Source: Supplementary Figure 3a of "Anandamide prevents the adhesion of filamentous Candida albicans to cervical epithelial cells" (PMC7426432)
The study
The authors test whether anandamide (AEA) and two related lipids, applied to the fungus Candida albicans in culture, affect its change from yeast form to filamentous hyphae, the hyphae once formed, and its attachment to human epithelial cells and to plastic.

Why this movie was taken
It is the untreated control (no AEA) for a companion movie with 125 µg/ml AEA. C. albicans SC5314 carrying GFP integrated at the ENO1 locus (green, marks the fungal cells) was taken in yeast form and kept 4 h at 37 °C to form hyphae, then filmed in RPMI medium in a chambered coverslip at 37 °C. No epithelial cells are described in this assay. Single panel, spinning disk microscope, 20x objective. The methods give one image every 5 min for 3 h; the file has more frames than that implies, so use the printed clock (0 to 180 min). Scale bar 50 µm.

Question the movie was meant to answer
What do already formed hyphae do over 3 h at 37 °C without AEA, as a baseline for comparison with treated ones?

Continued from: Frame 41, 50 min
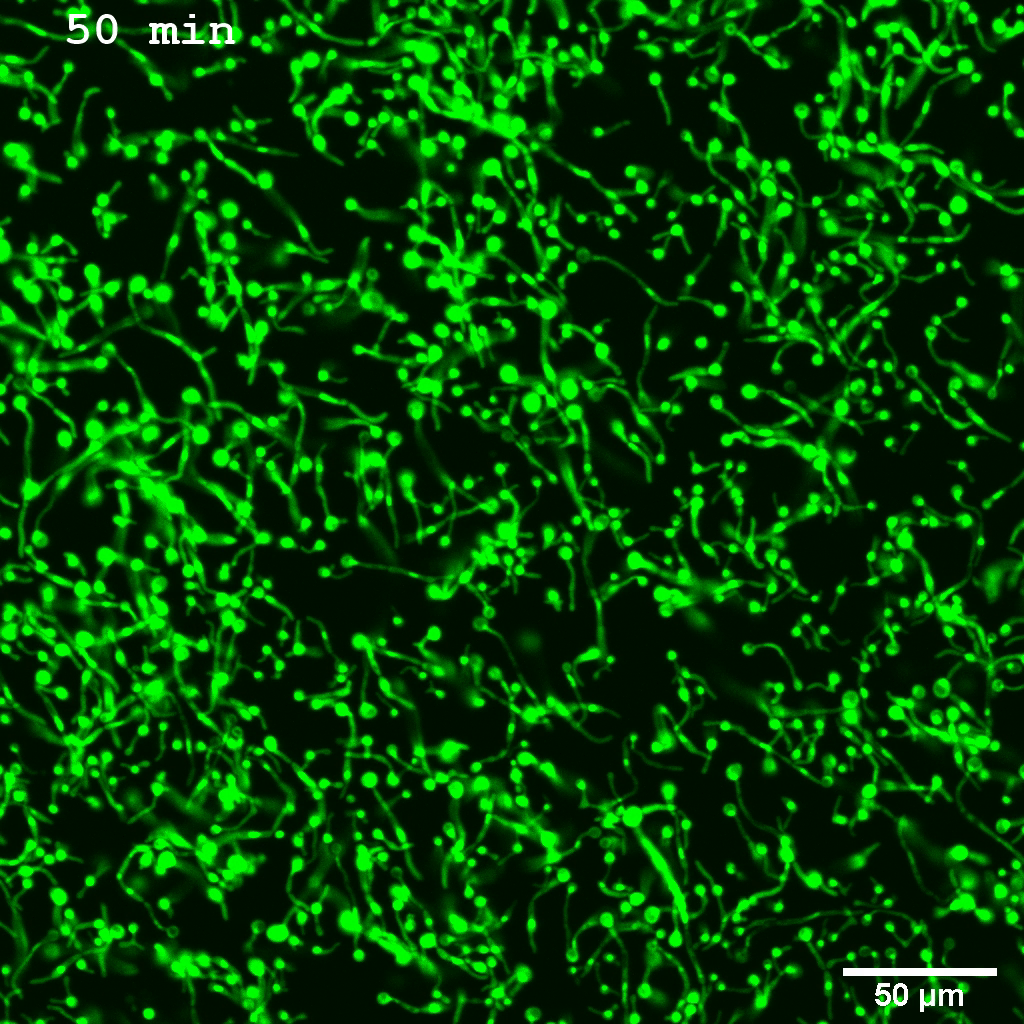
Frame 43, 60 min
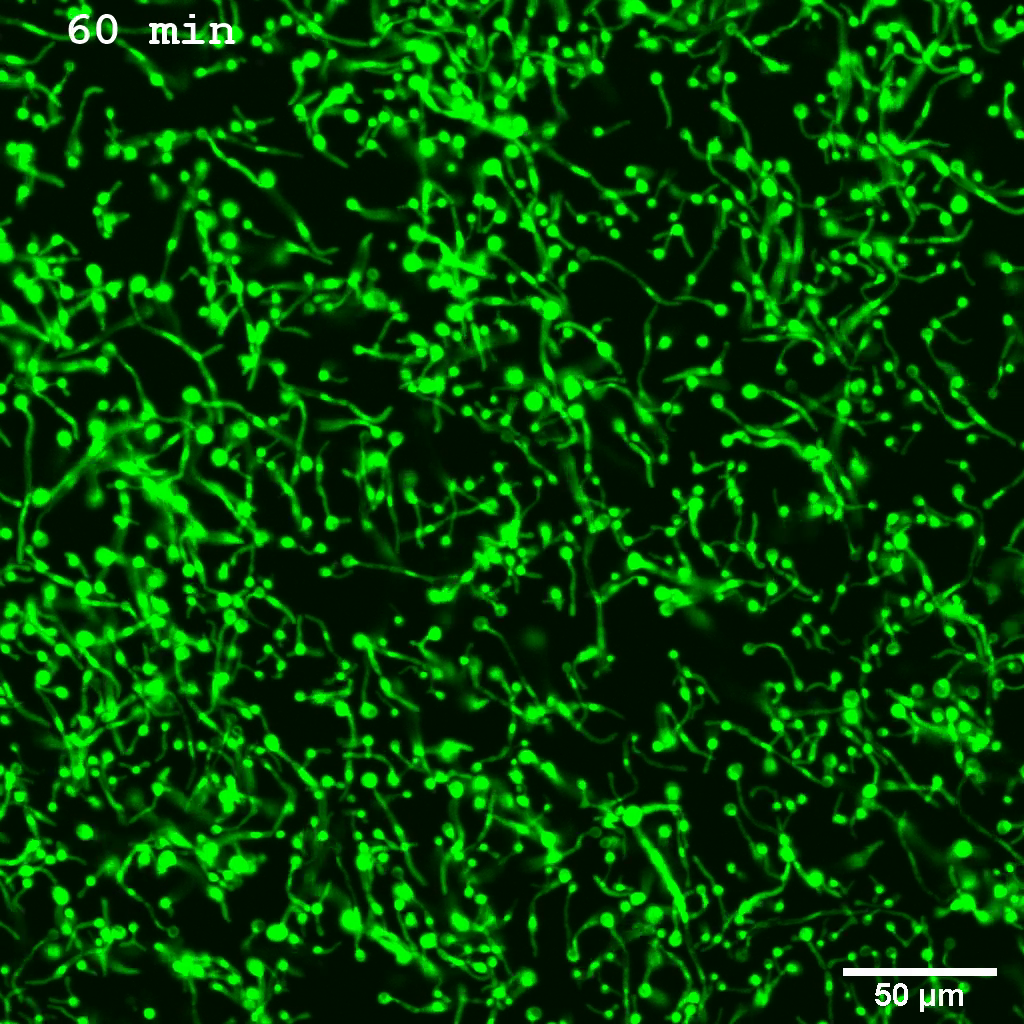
Attached Candida hyphae keep extending at their tips after an hour, but the larger changes come from loosely held filaments being repositioned. Traceable tips gain about 1-2 µm while their mothers stay put, so polarised growth continues without clear acceleration. More mothers are starting additional tubes: stubs now project from one right of the upper centre and one in the left-hand patch. Both mothers remain bright with GFP.

In the crowded upper-right patch, a broad out-of-focus bundle turns within the first 5 min, and neighbouring filaments then come into focus as a parallel group. At the left, a sweeping arc of filaments stays curved for 5 min, then gives way to a straighter bundle as the mother near its end shifts about 4 µm. Growth is too slow for either change. More probably, crossing hyphae slip or release bending strain as contacts give way, or slight flow moves them.

Cells also shift in depth: an upper-left clump resolves into separate mothers, while another near the right edge fades from focus. The dim mother in the central gap remains visible nearby, so it may be tethered just off the focal plane.

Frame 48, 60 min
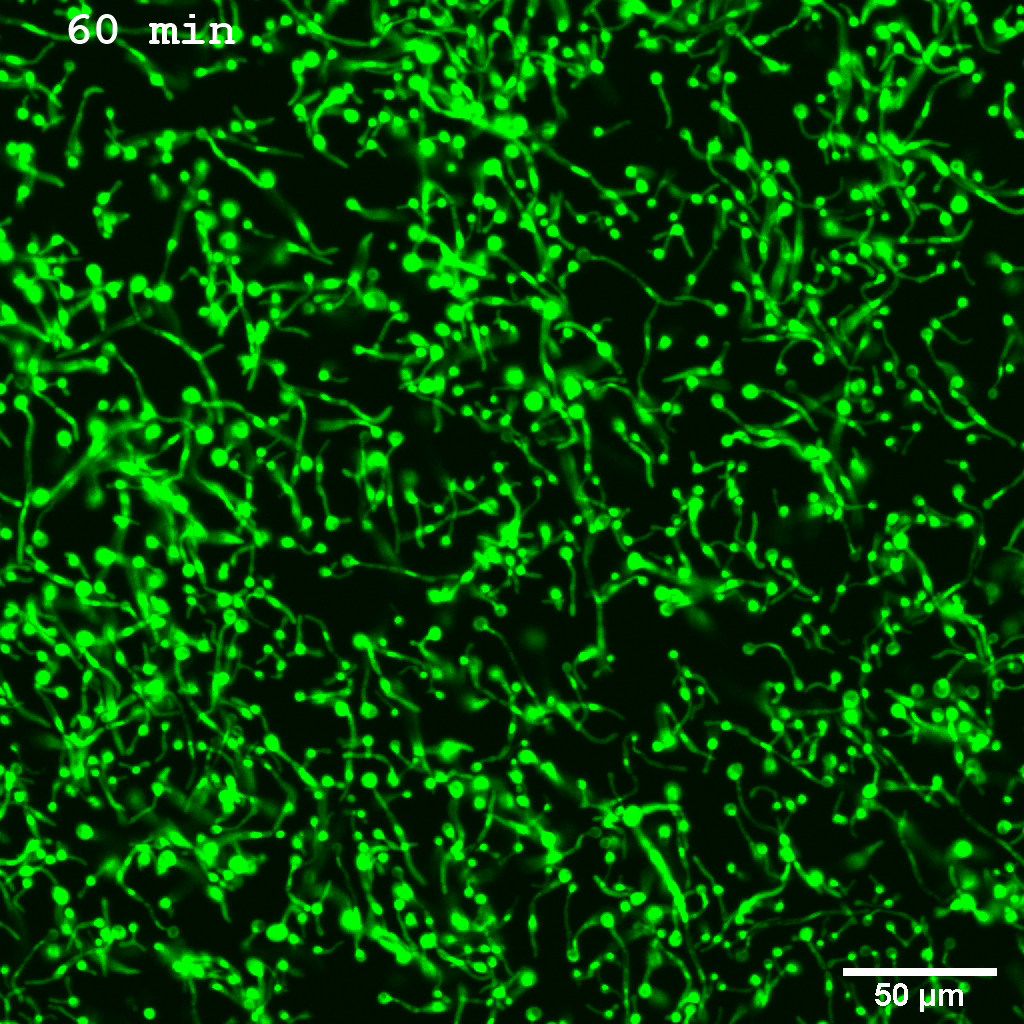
The Candida hyphae show no visible change. The clock stays at 60 min and every mother, tube and tip matches, so this is the same time point held on screen. It says nothing about a pause in growth or about firmer attachment.

The held view does show that growth direction varies between cells. Some filaments run nearly straight for tens of micrometres, while others, including several isolated ones toward the lower right, bend into hooks or gentle waves. New wall is added at the apex, so a bend can record a past change in growth axis. In other work, C. albicans tips reorient on contact with an obstacle, although Spitzenkörper position did not predict the new direction after a head-on collision (PMC4371639). At least one bend here did form by growth: in the upper left, a tip that met a neighbouring hypha has kept lengthening at a new angle since 40 min. Other bends could be passive, from settling or being pushed by neighbours.

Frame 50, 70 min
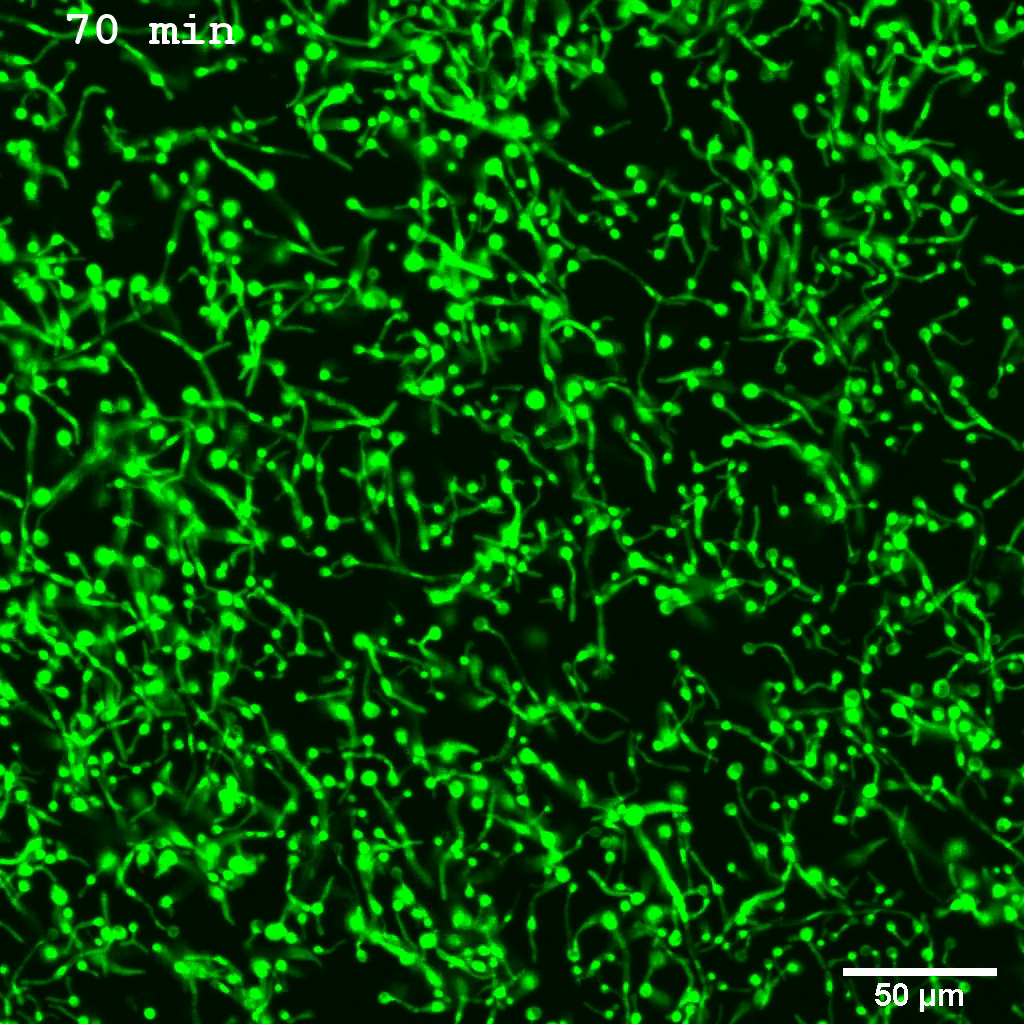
Anchored Candida hyphae keep adding wall at their tips, and the crowded areas are still loosening and settling around them. Tips in the open gaps advance about 1-2 µm from mothers that stay put, within the earlier range, so polarised secretion is probably still well supplied after 70 min. The second tubes on several mothers lengthen as well, and a round cell right of the upper centre begins to show a nub.

The largest change is in the dense left-hand patch, where the thick bundle loses its bright core, mostly within the first 5 min, and separate filaments become easier to see. Hyphae stacked there have probably slid apart or moved out of the focal plane. Losing GFP is less likely, since neighbouring cells stay bright.

Elsewhere, a mother in the upper centre dims by 65 min and is gone by 70 min, and another near the lower right becomes a blur. Both probably lifted off, although their neighbours stay in place. So attachment remains uneven in untreated cells, and losing a cell from view here need not mean it died.

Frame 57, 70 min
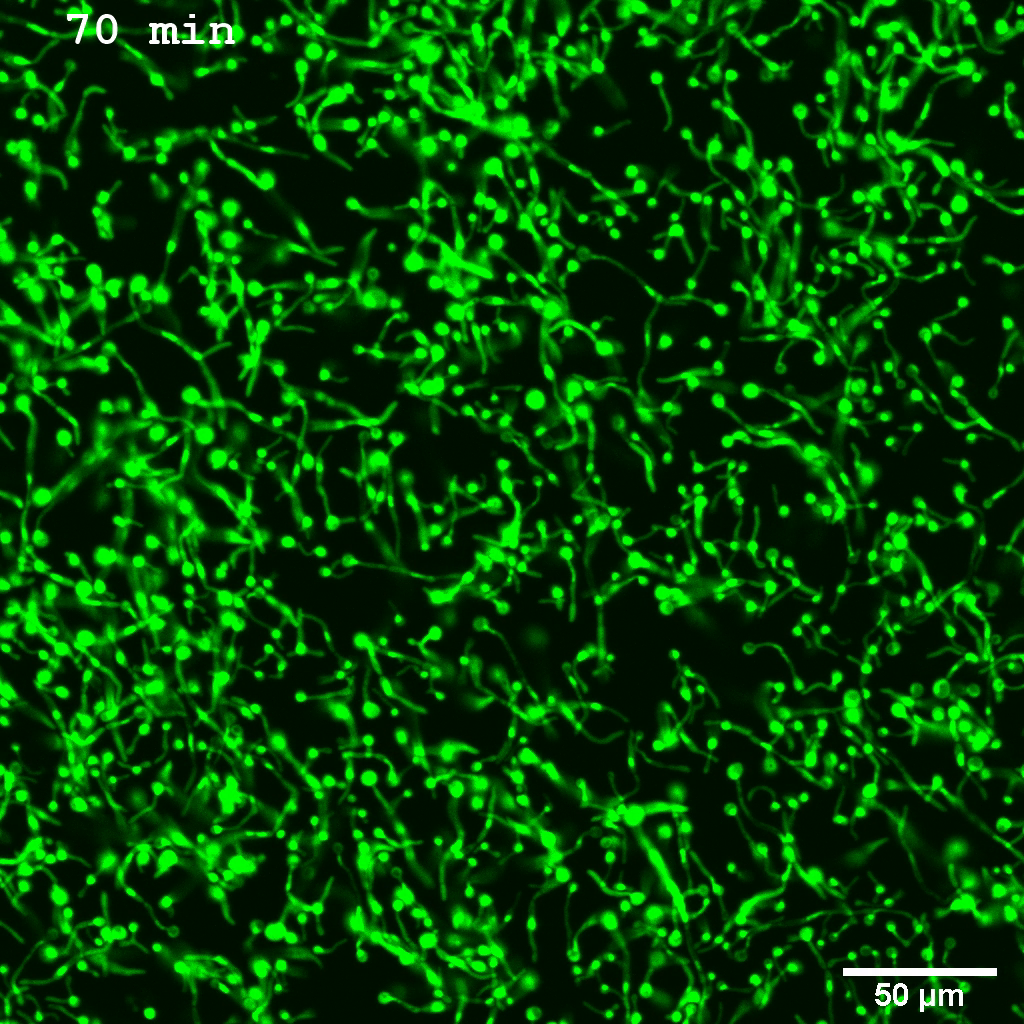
The Candida hyphae show no visible change: the clock stays at 70 min and every mother, tube and tip matches, so this is the same time point held on screen. It says nothing about a pause in growth or about firmer attachment.

The held view does show why branching is hard to score here. Filaments meet in three-way junctions, one in the open area right of the upper centre and another in the upper left, with arms of similar width. Both look like branches in this frame, but the preceding time points show otherwise. At right of the upper centre, separate hyphae were still apart at 30 min and have since grown together. In the upper left, two separate tips touched at about 20-30 min and each has continued past the other. In other work on C. albicans, true lateral branches usually emerge behind the tip, near a septum. So a junction counts only if a side arm is watched emerging, as with the small arm at the base of a tube beside the central gap.

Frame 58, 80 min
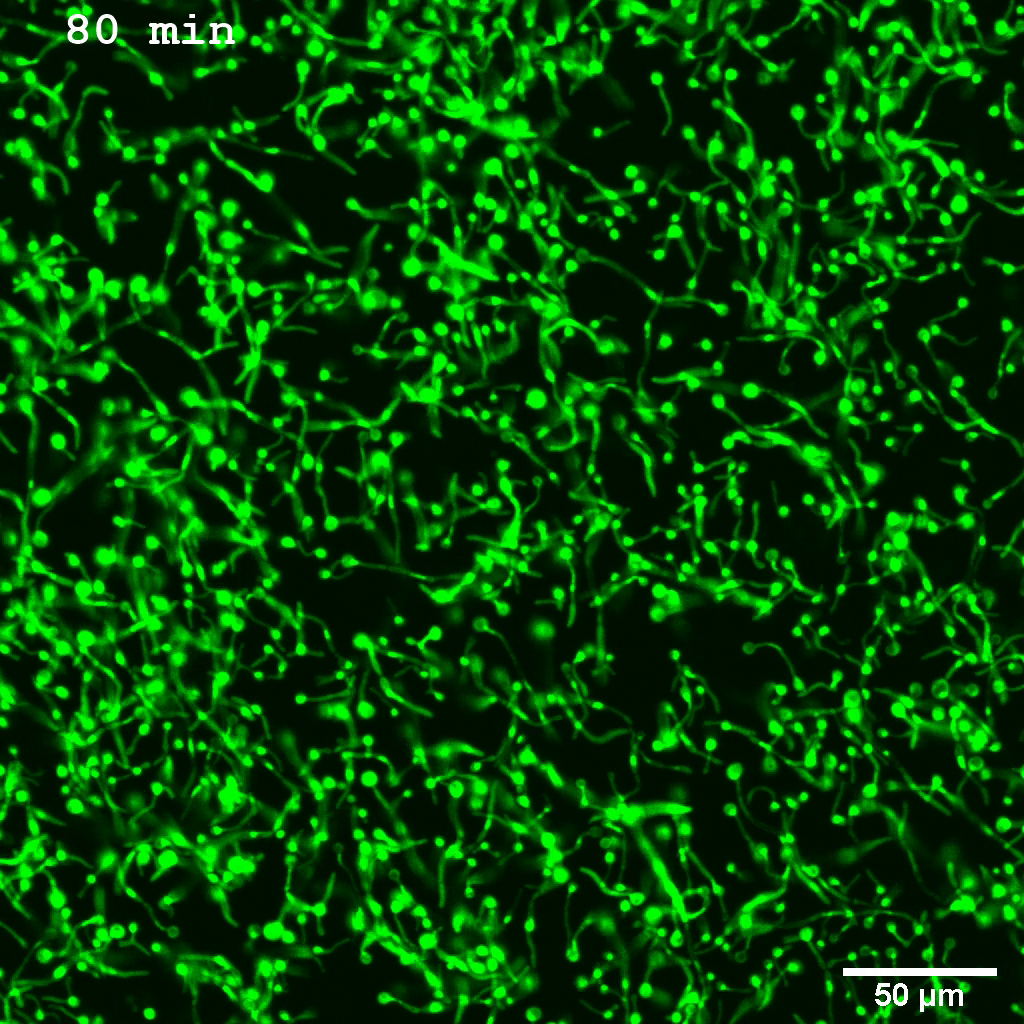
Anchored Candida hyphae are still extending at their tips. Those that can be traced gain about 1.5-2.5 µm from mothers that stay put, so polarised growth remains steady at 80 min. The second tubes that emerged from mothers earlier keep lengthening, and the small side arm beside the central gap is now clear.

The mother at the upper edge of the central gap bears on vacuolation. It keeps a dim-centred, sharp-rimmed ring in the same place, as it has for several time points, while GFP stays visible in its tube. An enlarged vacuole, displacing GFP-filled cytoplasm to the rim or into the tube, explains this better than a small, passing focus change.

The mother hanging dimly in the central gap brightens again and shifts about 3-4 µm. This favours tethering near the focal plane over loss of GFP. Elsewhere, crowded filaments keep tilting: a blurred bundle to the right of the centre sharpens, and a compact group of mothers in the upper centre changes orientation, with filaments newly in focus, too fast for growth.

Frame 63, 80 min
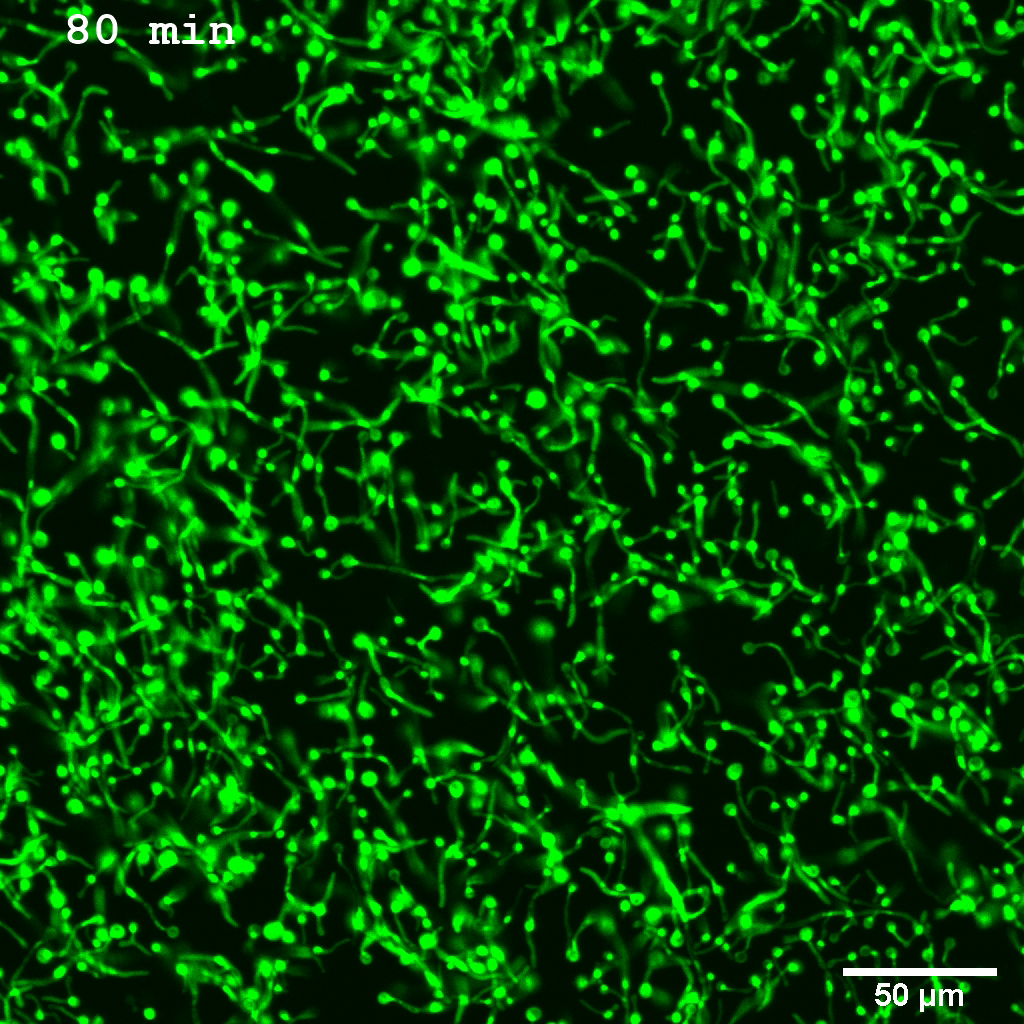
The Candida hyphae show no visible change: the clock stays at 80 min and every mother, tube and tip matches, so this is the same time point held on screen. It therefore cannot test whether the ring-shaped mothers persist, and it says nothing about a pause in growth or about firmer attachment.

The held view does show that untreated hyphae often lie together as well as singly. Two thick strands in the lower centre, close to each other, are several times wider than a single tube. The oblique one is probably a bundle of overlapping hyphae. The other ends in a single tapered tip that has been advancing about 1.5 µm per 10 min, so it contains at least one growing hypha, and saturation or defocus may account for much of its width. In other work, hypha-associated wall proteins such as Als3 help C. albicans cells stick to each other. Similar adhesion could hold bundled hyphae together, but settling in clumps would also stack filaments, and cytosolic GFP cannot show contacts between walls.

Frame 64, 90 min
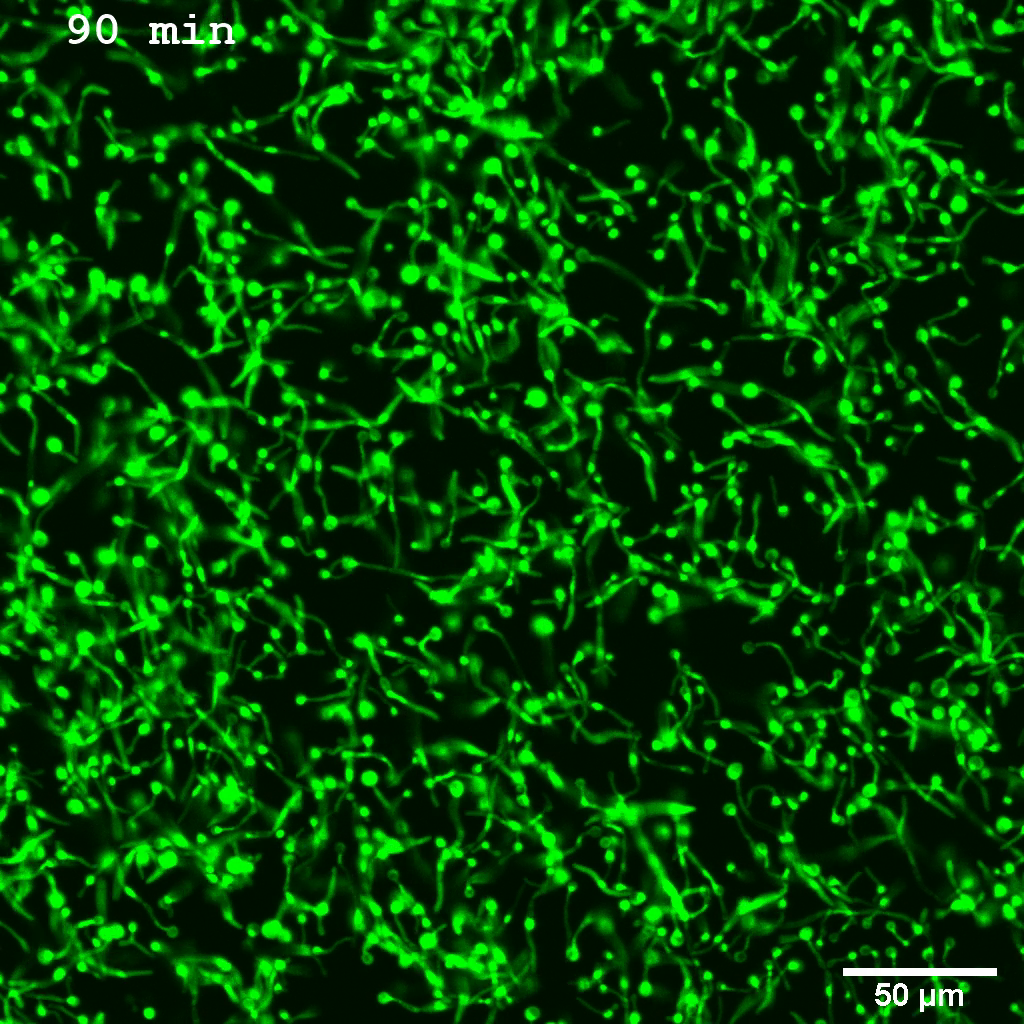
At the halfway point, anchored Candida hyphae are still extending. Filaments that can be traced gain about 1-2 µm beyond mothers that stay put, or 0.1-0.2 µm/min, which is the same pace as in the first hour. Second tubes from several mothers lengthen alongside the first ones.

Two mothers now change in a way that reports vacuolation. One right of the upper centre and one toward the lower right were filled with GFP at 80 min and are now sharp rings in the same place. In the second, GFP is concentrated in the start of its own tube, next to the emptied mother. Cytoplasm moving forward while a vacuole fills the mother explains this better than a focus change, though cytosolic GFP shows a vacuole only by exclusion.

Loose cells move less than before. The mother in the central gap sharpens and brightens almost in place, further support for tethering, and a second blurred mother becomes clearer to its left. The blurred left-hand bundle mostly holds its course. Most of the network has probably reached a stable set of contacts.

